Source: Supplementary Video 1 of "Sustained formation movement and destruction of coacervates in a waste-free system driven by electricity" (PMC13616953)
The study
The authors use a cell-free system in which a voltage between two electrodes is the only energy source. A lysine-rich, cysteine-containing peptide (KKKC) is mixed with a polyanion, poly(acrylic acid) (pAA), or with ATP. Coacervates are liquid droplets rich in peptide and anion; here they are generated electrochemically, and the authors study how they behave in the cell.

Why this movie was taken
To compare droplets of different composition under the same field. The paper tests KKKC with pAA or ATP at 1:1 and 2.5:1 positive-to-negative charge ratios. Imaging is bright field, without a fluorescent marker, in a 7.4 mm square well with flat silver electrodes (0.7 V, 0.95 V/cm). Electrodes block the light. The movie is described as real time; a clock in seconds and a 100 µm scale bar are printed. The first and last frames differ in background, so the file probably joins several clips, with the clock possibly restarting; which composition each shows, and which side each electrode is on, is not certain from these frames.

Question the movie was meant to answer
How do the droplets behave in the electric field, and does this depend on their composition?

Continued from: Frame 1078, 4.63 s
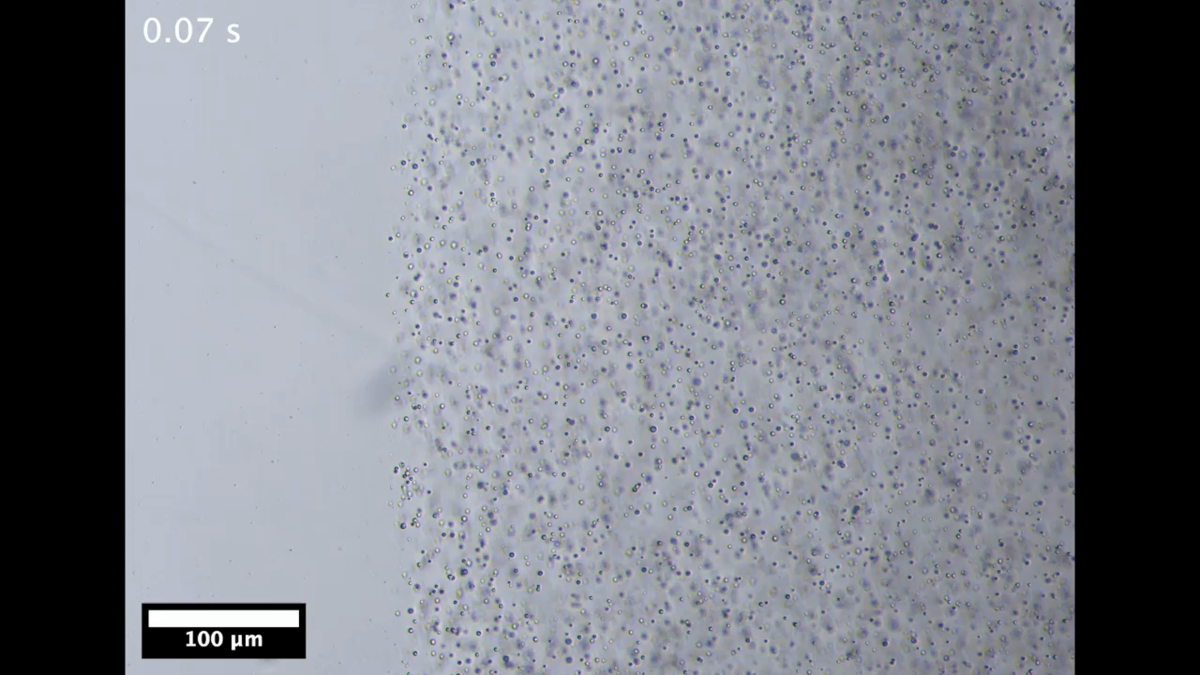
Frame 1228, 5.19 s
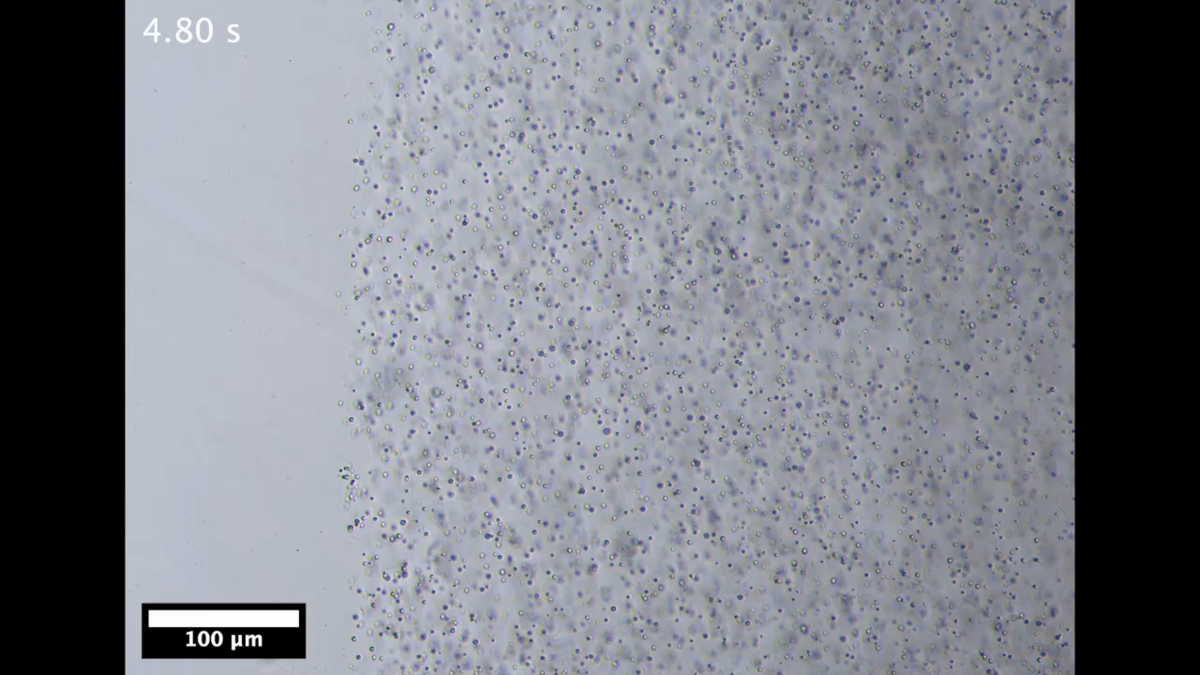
The 2.5:1 KKKC:ATP droplets are moving toward the cathode, and this time the front advances with them. Droplets at its edge travel about 30-35 µm in 4.7 s on the printed clock (7-8 µm/s) and stay at the edge, so the front is a transported boundary; condensation of new droplets ahead of it is not needed. Deeper in, drift is slower, about 6 µm/s.

The faint specks in the clear solution move too, and not all the same way. Just ahead of the front they follow it, about 90 µm ahead they are nearly still, and farther toward the cathode they move back toward the front at 2-4 µm/s. Opposing motion excludes stage drift and shows transport converging ahead of the front. Fluid meeting and turning out of the focal plane would do this; so might a pH gradient that reverses the specks' charge near the cathode. Both are guesses, and the specks may not be droplets.

At this speed droplets would cover about 4.5 mm in 10 min, which fits an anodic origin without proving it. The direction also fits excess lysine, but both pAA mixtures went this way too. Large and small droplets drift alike, whereas coacervate electrophoresis elsewhere is faster for larger droplets (PMC11053090), so fluid flow probably contributes. I see no clear fusion or growth.

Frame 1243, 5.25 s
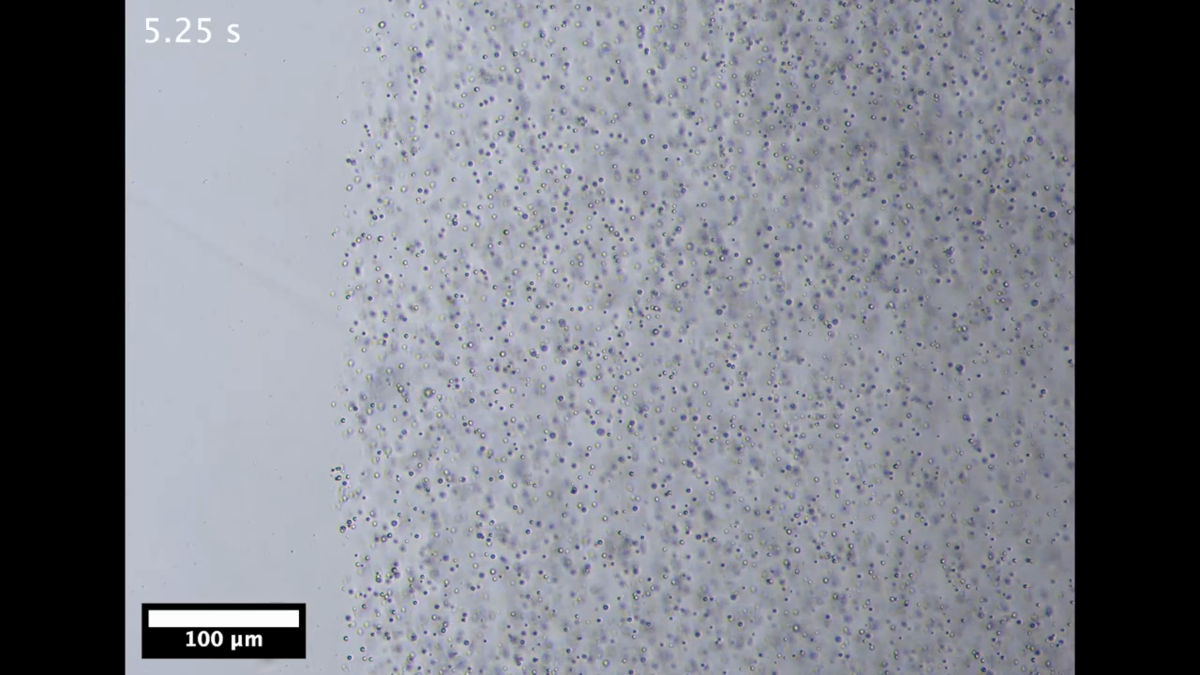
The 2.5:1 KKKC:ATP suspension keeps moving toward the cathode almost as a single sheet. In 0.45 s on the printed clock, droplets at and just behind the front advance about 5-6 µm, and those farthest from it about 4-5 µm. This suspension therefore shows none of the slowing behind the front seen in the first clip; droplets nearest the clear solution lead slightly, so it is being stretched rather than compressed.

That gives roughly 10-14 µm/s, above my earlier 7-8 µm/s average, but one update makes a jump about three times the usual step, so uneven image timing explains the excess better than a quickening drive. Even the lower value needs about 100 mV by the rigid-particle formula at the nominal field. A liquid droplet could need less if its surface flows, so speed alone cannot decide between electrophoresis and fluid flow. The interval is too short to show whether the front will stall where the specks ahead of it stood nearly still. I see no clear fusion or growth.

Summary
Lysine-rich KKKC and a polyanion separate from water as droplets. Probably, anodic oxidation links peptides through disulfides and promotes this, but every clip begins with droplets already present, so their formation is not seen. What the movie shows is transport.

After 35 min, pAA 1:1 droplets (0.80-2.20 s) move at about 1 µm/s toward the cathode and slow within some 55 µm of a nearly stationary front. After 10 min, pAA 2.5:1 (2.55-3.33 s) streams toward the cathode at 15-30 µm/s far from it and about 8 µm/s beside its shadow; an irregular body keeps the pace of the droplets around it. After 40 min, sparse ATP 1:1 droplets (3.57-4.36 s) drift obliquely toward the anode at 3-4 µm/s, slowing to about 2 µm/s near it. After 10 min, ATP 2.5:1 (4.63-5.25 s) advances toward the cathode with its front at 7-8 µm/s, while specks far ahead move the opposite way.

Speeds use the printed clocks, and apparent pauses are repeated or nearly repeated images. I saw no clear fusion, growth or dissolution. Droplet charge and moving fluid probably both contribute.

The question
Partly answered. Droplets drift collectively under voltage, and direction and speed differ between mixtures. Both pAA mixtures and ATP 2.5:1 go to the cathode, as expected if their surfaces are positive; ATP 1:1 goes to the anode (3.57-4.36 s), which suggests net negative charge. The 1:1 pAA drift is the slowest and the 2.5:1 pAA drift the fastest, as more excess lysine would predict.

Composition is not isolated as the cause: within each anion, 1:1 and 2.5:1 also differ in elapsed time, and position varies. The best-matched pairs, pAA and ATP at 1:1 (35 and 40 min) and at 2.5:1 (both 10 min), suggest that the anion matters. Slowing near both electrodes, the sideways ATP 1:1 drift, the converging specks and the irregular body suggest fluid flow. With no field-off or reversed-polarity control, charge remains an inference.

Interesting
1. Transport converges near the fronts. The pAA 1:1 front hardly advances while its droplets slow (0.80-2.20 s); the ATP 2.5:1 front moves at full speed (4.63-5.25 s), but specks about 90 µm ahead stand still and those beyond move back toward it. Recirculating liquid, or a pH gradient that reverses charge, could do this. Confidence: high in the motion, low in the cause. Test: track droplets and neutral beads through depth with pH imaging, then reverse polarity.

2. ATP 1:1 droplets are almost absent within 40 µm of the anode although they drift toward it and slow on approach (3.57-4.36 s). They could dissolve in electrode-altered pH, or flow could carry them out of focus. Confidence: high in the scarcity, low in the cause. Test: confocal imaging of labelled peptide with local pH and disulfide measurements.

3. Touching droplets stay distinct (clearest at 2.93-3.33 s). Surface charge or disulfide-stiffened, gel-like interiors could delay fusion. Confidence: low to moderate, because clips are short and contacts may be projection overlaps. Test: push pairs together with optical tweezers, measure FRAP, and vary salt and reductant.

4. A companion time-lapse of pAA 2.5:1 shows the solution beside the anode clear at 0 min, holding a droplet front that bulges out from the anode at 5 min, and filled by 10 min. This supports an anodic origin for droplets that here are only seen in transit. Confidence: moderate. Test: image the whole well from voltage onset with a thiol or disulfide probe.

